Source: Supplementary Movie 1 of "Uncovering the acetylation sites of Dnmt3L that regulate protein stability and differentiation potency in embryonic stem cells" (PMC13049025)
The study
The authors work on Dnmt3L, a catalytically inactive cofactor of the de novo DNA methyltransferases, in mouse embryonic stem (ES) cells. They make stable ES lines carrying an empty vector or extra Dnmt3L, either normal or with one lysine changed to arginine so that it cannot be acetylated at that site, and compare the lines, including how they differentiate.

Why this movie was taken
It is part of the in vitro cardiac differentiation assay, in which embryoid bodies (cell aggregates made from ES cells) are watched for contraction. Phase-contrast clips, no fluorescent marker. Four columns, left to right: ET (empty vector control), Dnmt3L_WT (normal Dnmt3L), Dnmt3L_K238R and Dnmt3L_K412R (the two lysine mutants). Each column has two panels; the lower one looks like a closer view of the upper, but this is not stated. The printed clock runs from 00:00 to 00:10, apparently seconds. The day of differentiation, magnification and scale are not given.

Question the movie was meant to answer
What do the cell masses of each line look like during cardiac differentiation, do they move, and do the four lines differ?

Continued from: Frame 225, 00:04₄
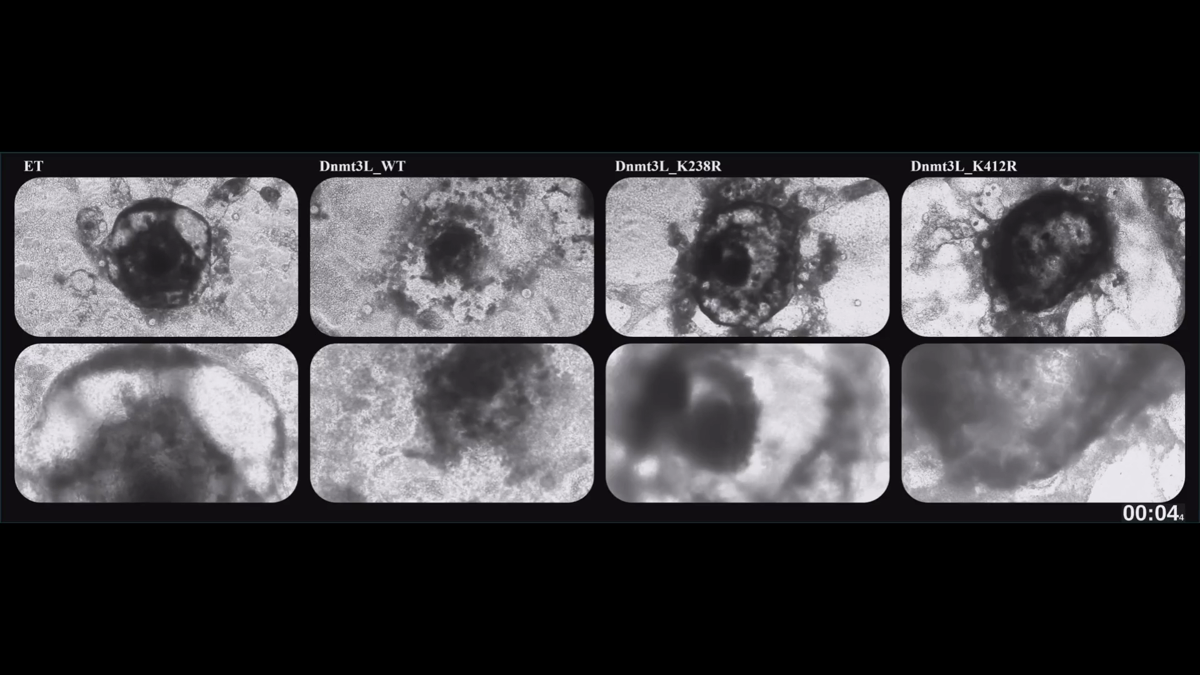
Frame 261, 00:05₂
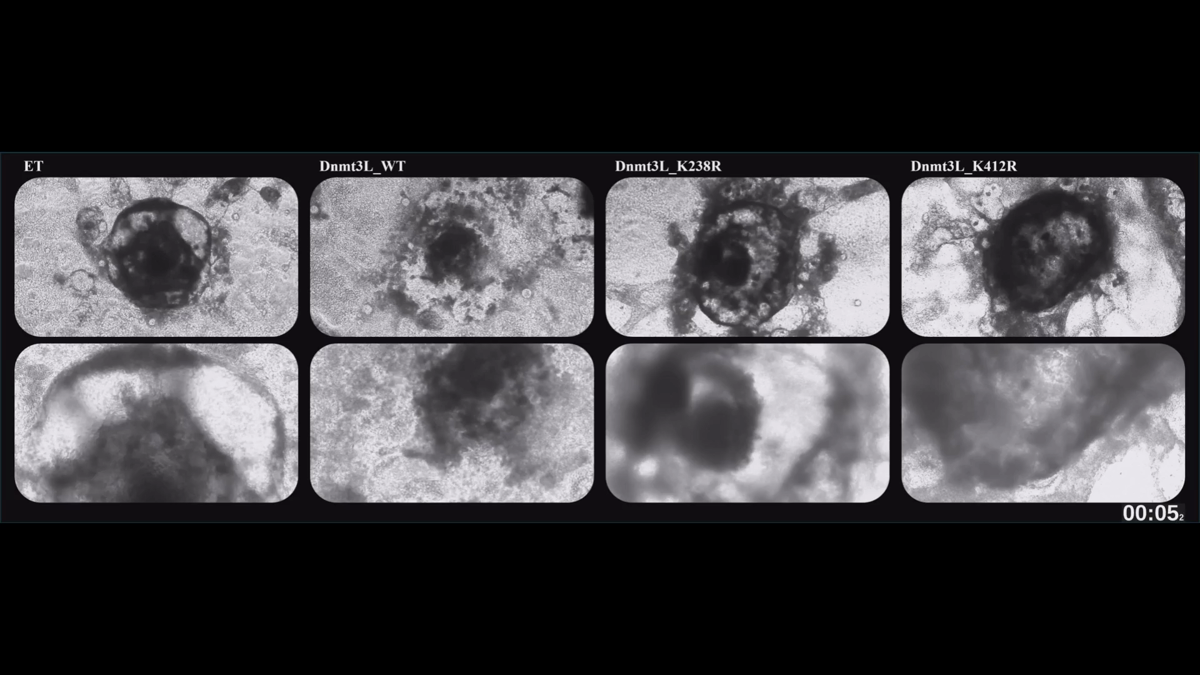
The K412R body contracts again: its rim pulls inward from about 4.7 s, the tissue just inside moves toward the centre, and both ease back at about 5.0 s. This is roughly 2.4 to 2.5 s after its last pull, so the body has a slow, fairly even rhythm. Its displacement is far smaller than that of K238R, which could reflect fewer cardiomyocytes, a stiffer and thicker rim resisting them, or simply the plane and magnification chosen.

The K238R inner mass completes its recoil by about 4.6 s and is still afterwards. The control core draws its flank in at 4.6 s, releases it at 4.9 s as the notched margin sinks, and starts to refill. The WT clump edge relaxes from its 4.4 s jump and jumps again at the end, at about 5.2 s.

Four unconnected bodies are thus beating at their own rates, as expected when each has its own pacemaker-like cells.

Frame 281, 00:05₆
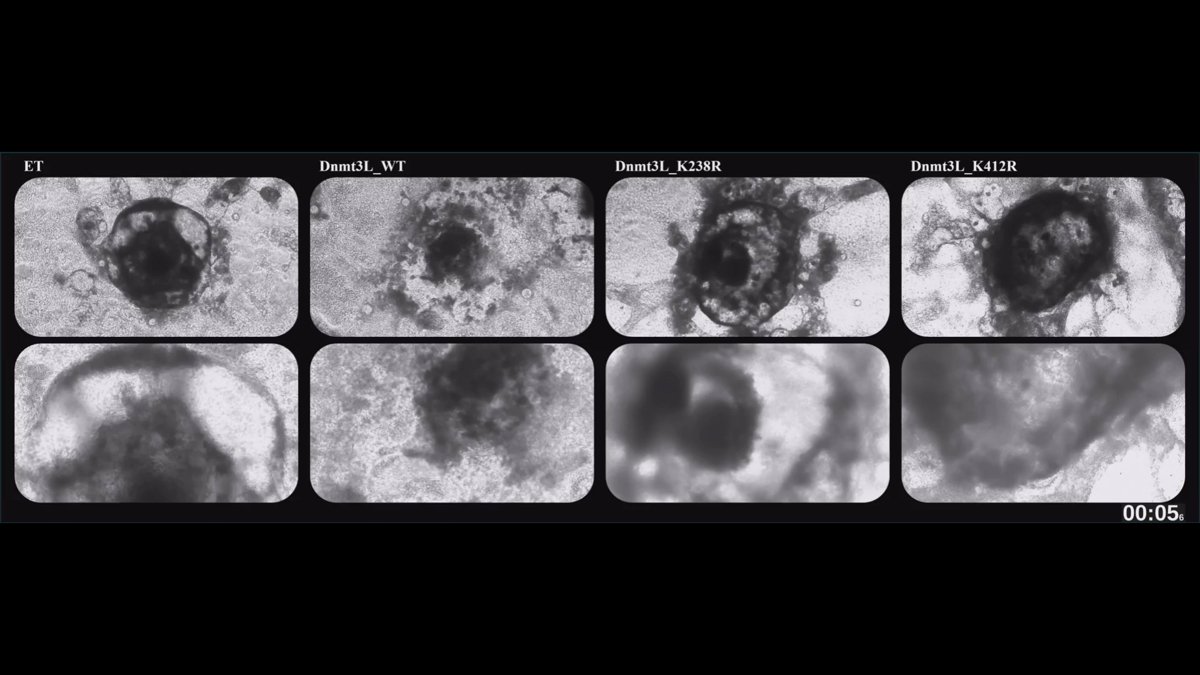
The WT body is the one whose beat falls in this interval. The clump edge and the loose cells below it, displaced at about 5.2 s, return by just after 5.3 s and then settle slowly. The quick displacement followed by a drawn-out return is what active shortening and passive restretching would give. The movement is greatest in the loose sheet and at the clump's edge and least in the dense interior, so the contractile cells probably lie in flat outgrowth, or the dense centre is too thick to be shifted.

The control core is relaxing and refilling: its deep tissue and notched margin move slowly outward after the beat at 4.9 s. The K238R inner mass and the K412R rim rest, about one second and under one second after their latest contractions.

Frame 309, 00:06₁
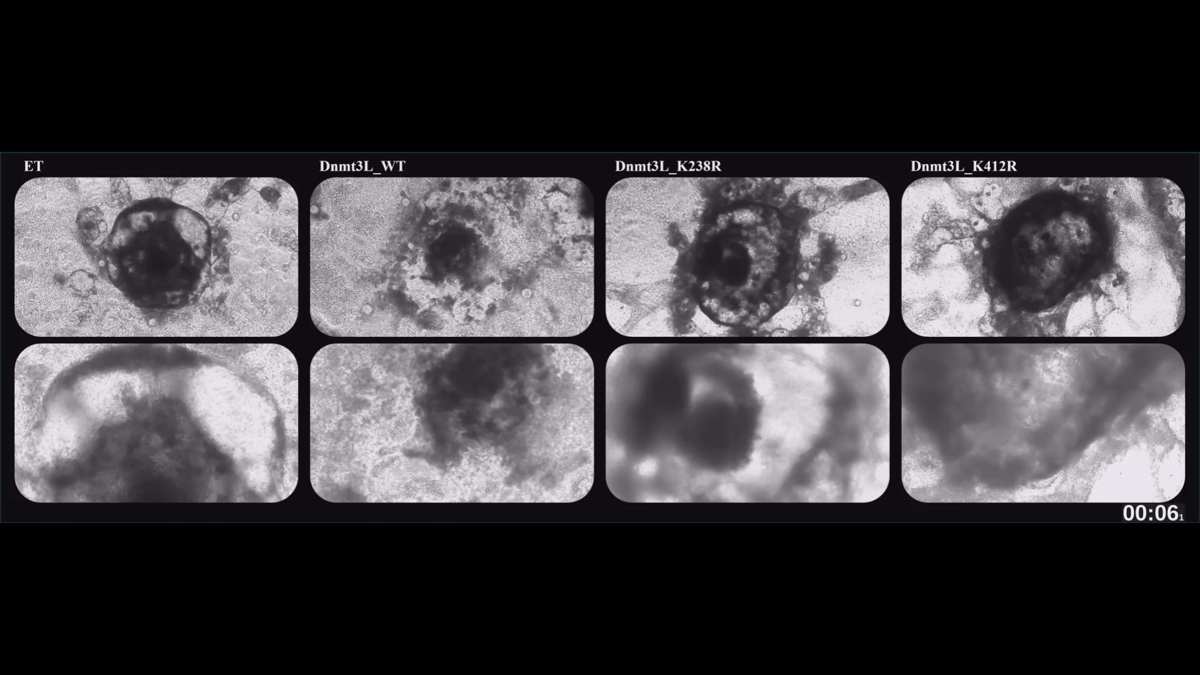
The control core beats again, its sixth cycle of the clip. The flank draws in at just under 5.8 s and releases within 0.1 s, while the notched margin sinks at 5.8 to 5.9 s and then begins its slow return. The flank's hold is shorter this time than in most cycles, when it lasts 0.2 to 0.3 s. The rhythm is steady at about one per second but single intervals differ by around a tenth of a second, which is normal for spontaneous pacemaking, where channel openings and calcium release from the sarcoplasmic reticulum vary from beat to beat.

The WT clump edge and sheet jump at about 5.9 s and recover by 6.1 s. The K412R rim settles slightly further outward at about 6.0 s; this step is too abrupt to time as relaxation and may owe something to video compression. The K238R inner mass rests.

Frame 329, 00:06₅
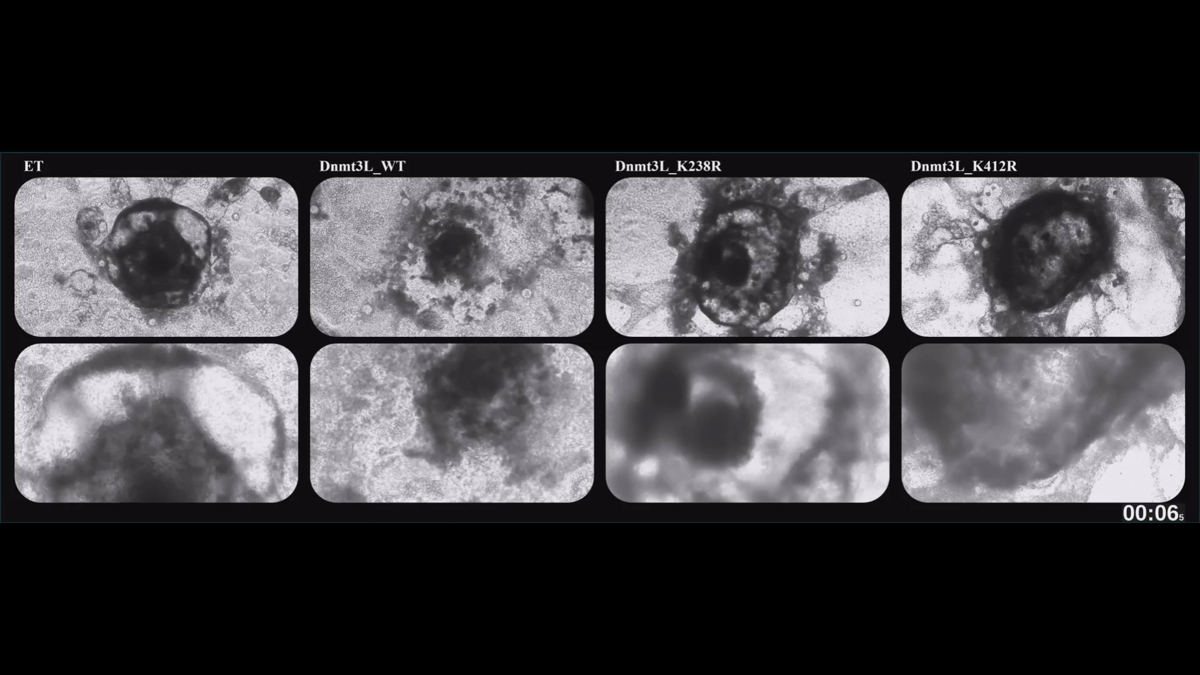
The K238R inner mass begins its third beat. The middle of the free edge draws in at about 6.4 s, and by 6.5 s the lower margin has shifted toward the crescent and the upper free edge has slid the same way, as in the two earlier contractions. The small dark body in the clear space and a nearby patch of the outer wall follow by a fraction of that distance. The interval since the last beat is a little over 2.2 s, almost the same as the one before, so the rhythm is slow but regular rather than sporadic.

The control core is in its slow outward phase, its notched margin returning toward the wall before the next pull. The WT clump and sheet are at rest after the jump at 5.9 s. The K412R rim is still.

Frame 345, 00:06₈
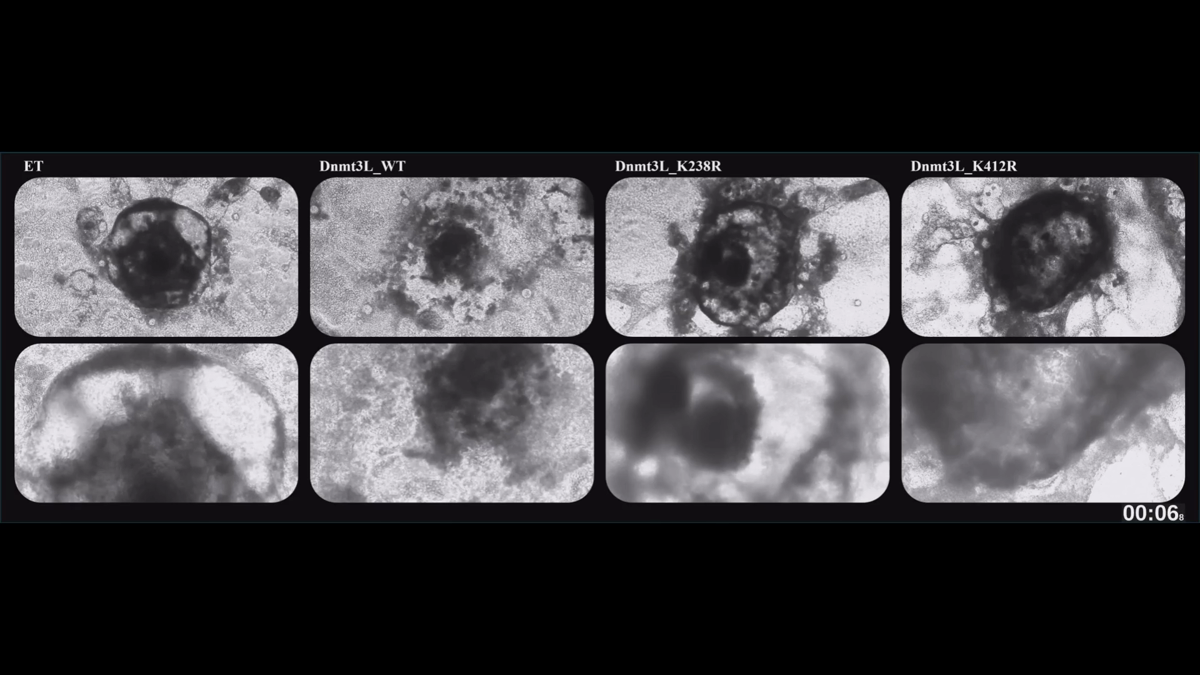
Three bodies move in this interval. The K238R inner mass swings back through rest from about 6.6 s, overshoots only briefly at 6.8 s and is almost home before 6.9 s. The second pull lasts well under 0.1 s here, against about 0.2 s in the first two beats. If two groups of cardiomyocytes fire in turn, the later one was probably recruited more weakly this time. The varying shape also argues against one beat being replayed in the clip.

The control core draws its flank in at just over 6.6 s and releases it at just under 6.9 s, when the notched margin sinks. The WT clump edge and sheet jump at 6.7 s and return by 6.8 s. These two rhythms drift in and out of step with each other, as independent pacemakers should.

The K412R rim rests.

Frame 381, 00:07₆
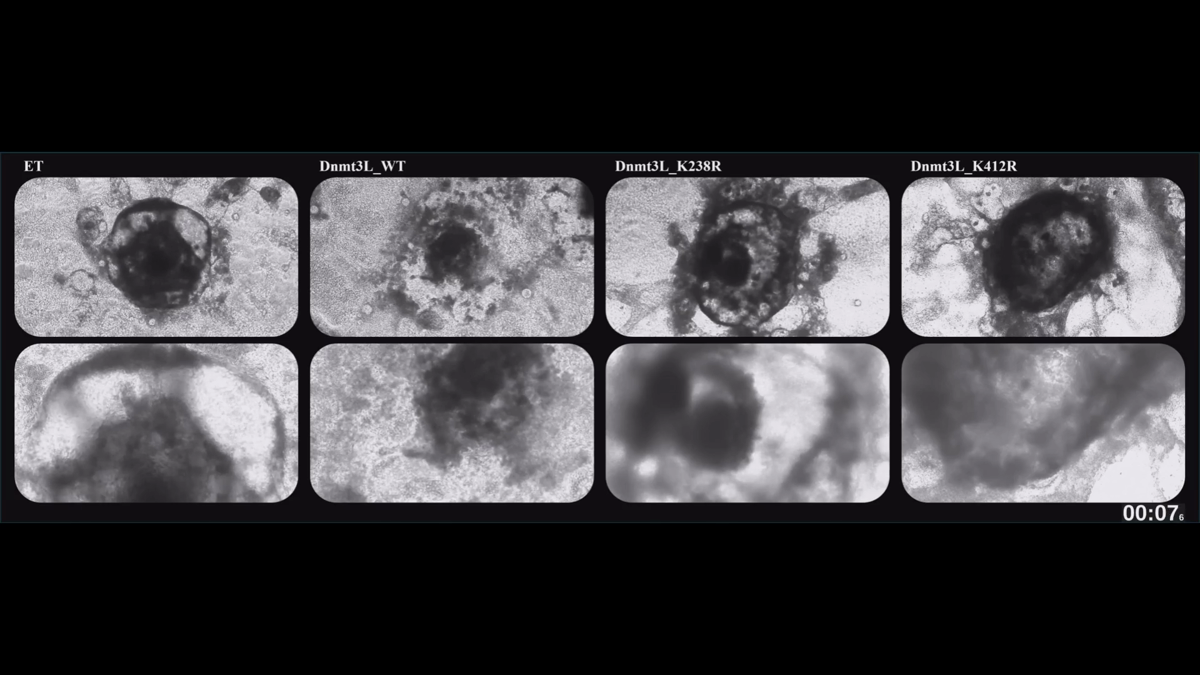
The K412R body contracts again at about 7.1 s. Its rim pulls inward, the tissue just inside shifts toward the centre, and most of the displacement is gone by 7.2 to 7.3 s, with a slower tail. The interval is again close to 2.4 s. The quick pull and slow tail suit sarcomeres shortening against a thick passive rim that is slow to restretch.

The WT clump edge and sheet jump at about 7.5 s and are partly recovered at 7.6 s. The control core's notched margin, sunk at 6.9 s, eases back toward the wall by about 7.1 s and continues outward, so the core does return after each pull. The K238R inner mass stays at rest after its beat, flat and still, with no small twitches between.

The rates are now clearly different: WT beats fastest, then the control, with both mutants slower. One body per line cannot show that Dnmt3L sets these rates.

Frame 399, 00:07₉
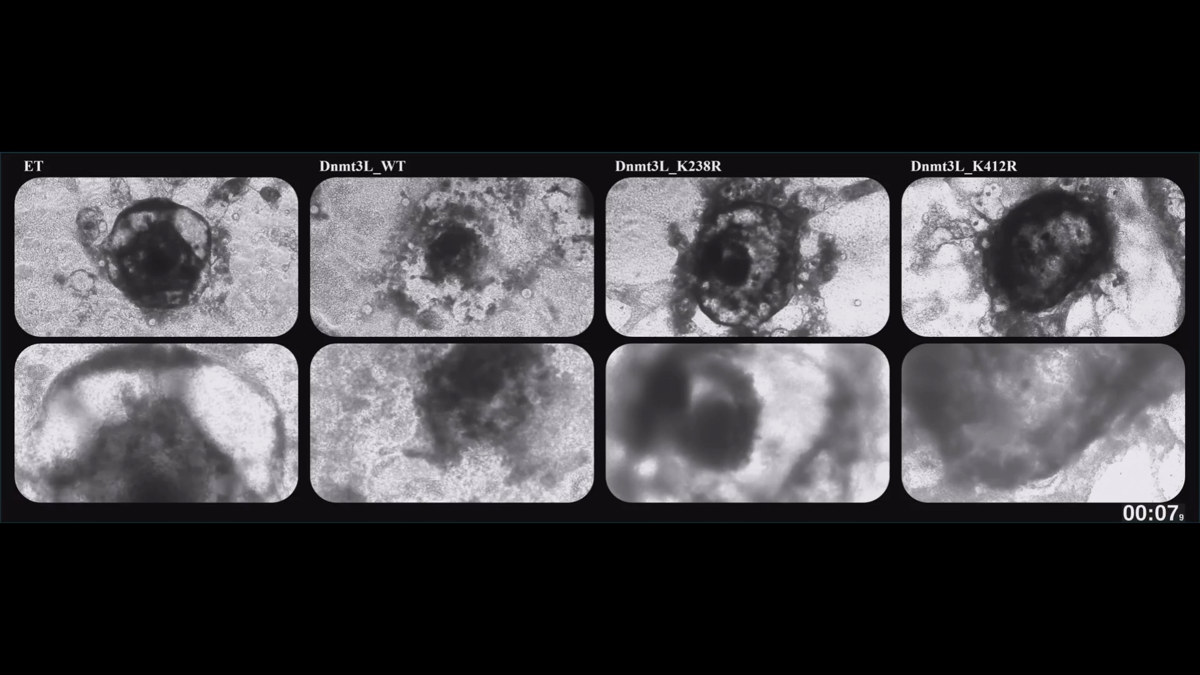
The control core beats. Its flank and deep mottled tissue draw in at about 7.7 s and hold for roughly a quarter of a second; at the end of the interval the flank springs back and the notched margin sinks. This is one second after the previous cycle and follows the same order. The strands and the wall around the clear spaces shift only slightly, so compliant tissue and fluid absorb most of the shortening. Only where the core meets the body's side wall, seen in the wider view, does the outline follow each beat.

The WT clump and sheet finish relaxing from their 7.5 s jump. The K238R inner mass and the K412R rim are in the long rest of their slower cycles, about 1.1 and 0.8 s after their latest contractions.

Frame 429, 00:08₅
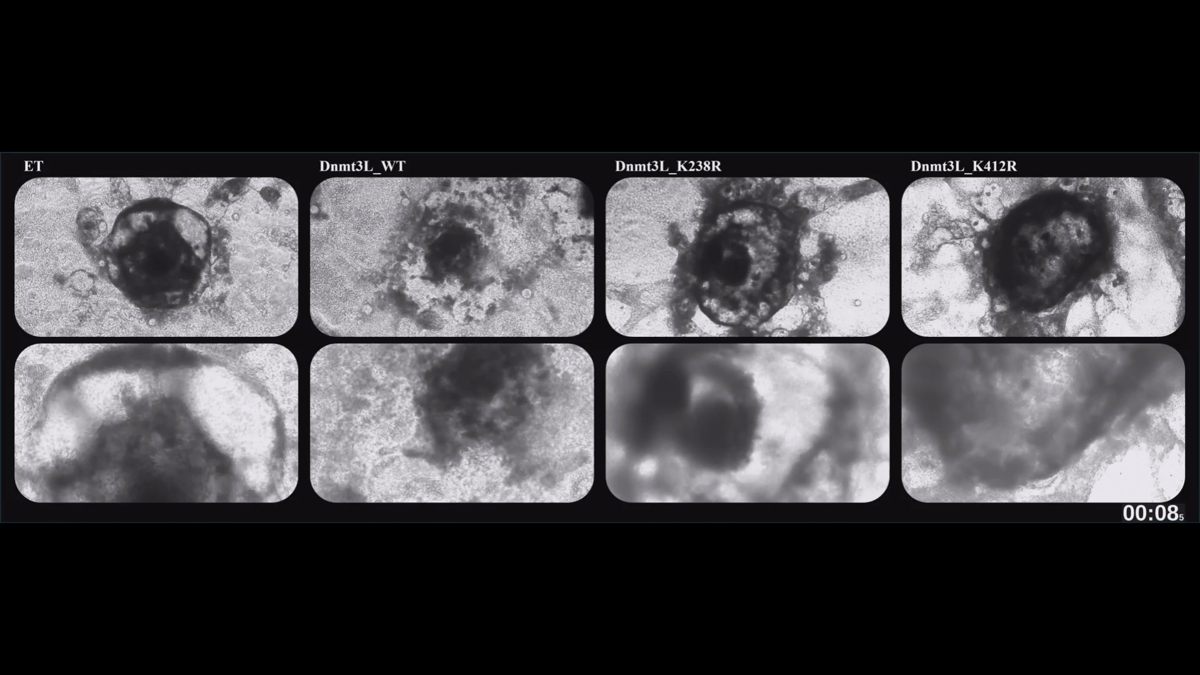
The control core relaxes after its beat: the notched margin, which sank at about 7.9 s, eases back by 8.1 s and keeps creeping outward to 8.5 s, while the flank stays at rest. The return takes longer than the pull, as expected when elastic neighbours and fluid restretch the tissue after calcium has been cleared.

The WT clump edge and sheet make their next jump at about 8.2 s and recover by 8.4 s. Eleven such jumps since the start give a mean interval of about 0.77 s, or close to 80 per minute if the clock is real time. So the flattened body, which has no wall or cavities, still contains working, well-paced cardiomyocytes, even though its movement is small.

The K238R inner mass rests. The K412R rim shows only a slight outward settling near 8.4 s, with no new pull.

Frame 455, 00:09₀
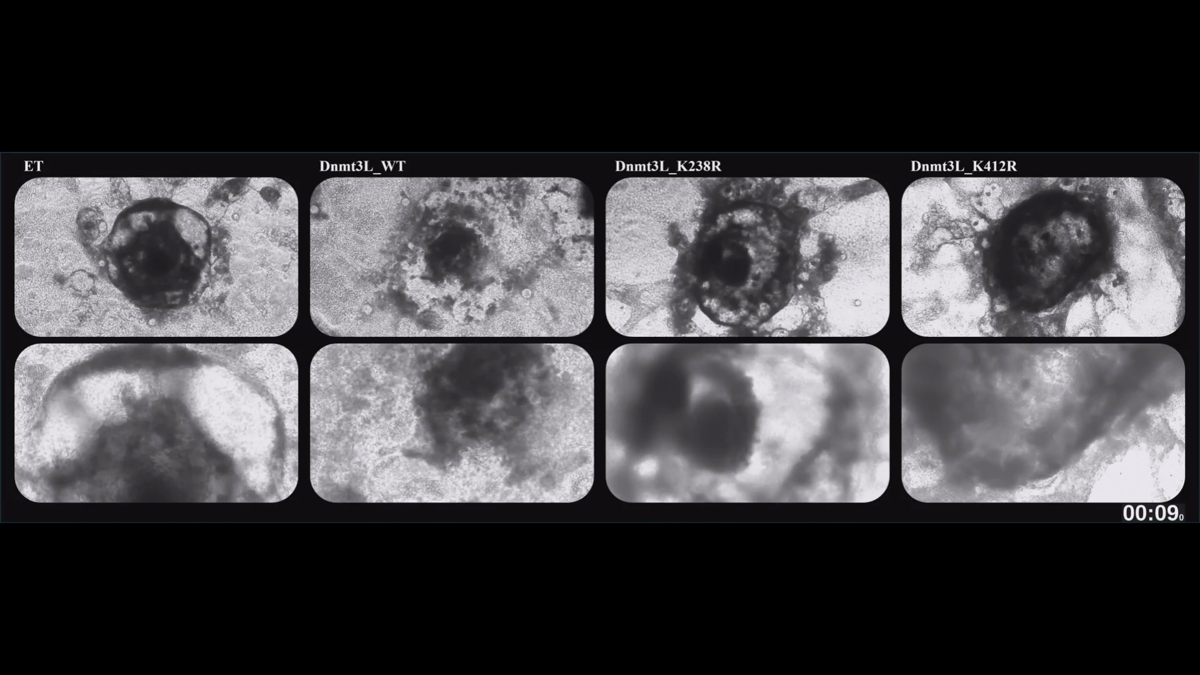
The K238R inner mass beats for the fourth time. The middle of its free edge draws in at about 8.7 s, the lower margin shifts toward the crescent at 8.9 s, and by 9.0 s the mass has swung past rest to the opposite side, so the crescent narrows and dims and the upper free edge draws back. The wall and the small dark body follow weakly. The interval is about 2.4 s, a little longer than the previous two, and this time the first movement leads the main pull by more. A slower spread of excitation from the initiating cells could explain that lead.

The control core draws its flank in at 8.6 s and releases it at 8.9 s as the notched margin sinks. The WT clump edge and sheet jump at 9.0 s, the next in their faster series. The K412R rim rests, nearly 2 s after its last pull. One body per line cannot tie these differences to the mutation.

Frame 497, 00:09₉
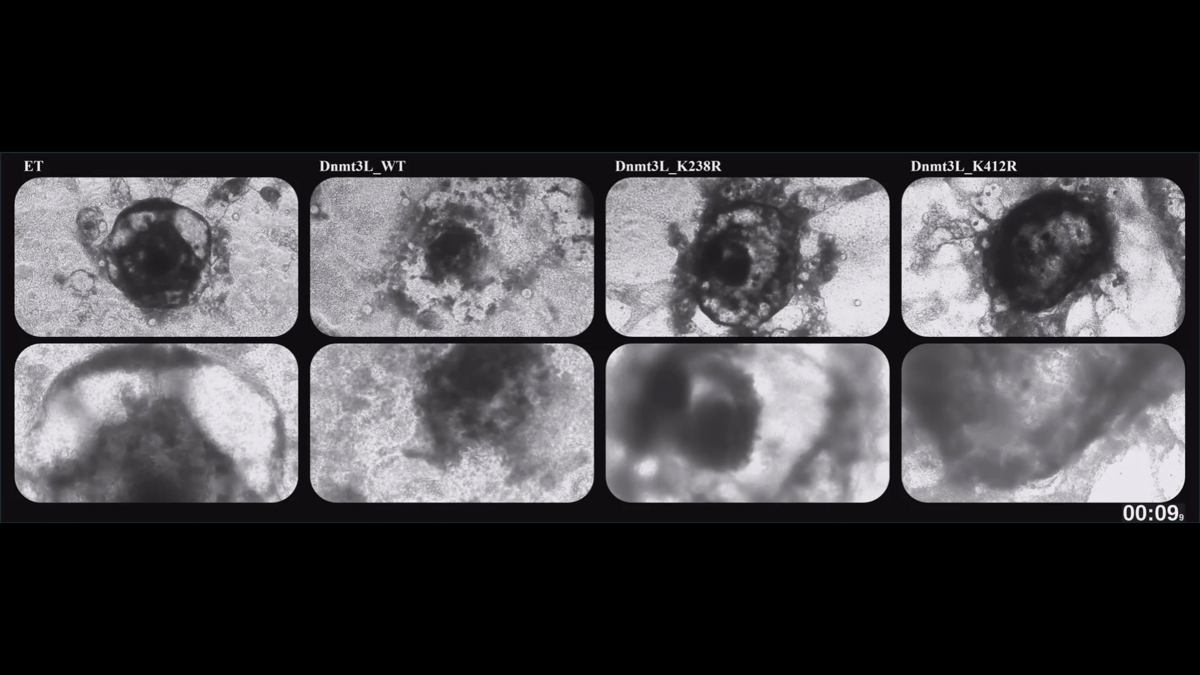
Every body completes part of a beat in this interval. The K238R inner mass recoils from its overshoot by about 9.3 s and is flat afterwards; the recoil is plain, as after the earlier three beats. The K412R rim pulls inward at just under 9.4 s and releases at about 9.6 s, a little over 2.2 s after its previous contraction. The control core's notched margin eases back from 9.1 s, and the core then draws its flank in at 9.7 s and releases it at 9.9 s; the strand that looks denser is tugged only slightly each time. The WT clump edge and sheet jump at just under 9.8 s and return by 9.9 s.

The two mutants share an interval near 2.3 to 2.4 s but contract at different moments, so they are not moved by a common disturbance. The likeness may be chance, since separate bodies of a single line can also differ widely in rate.

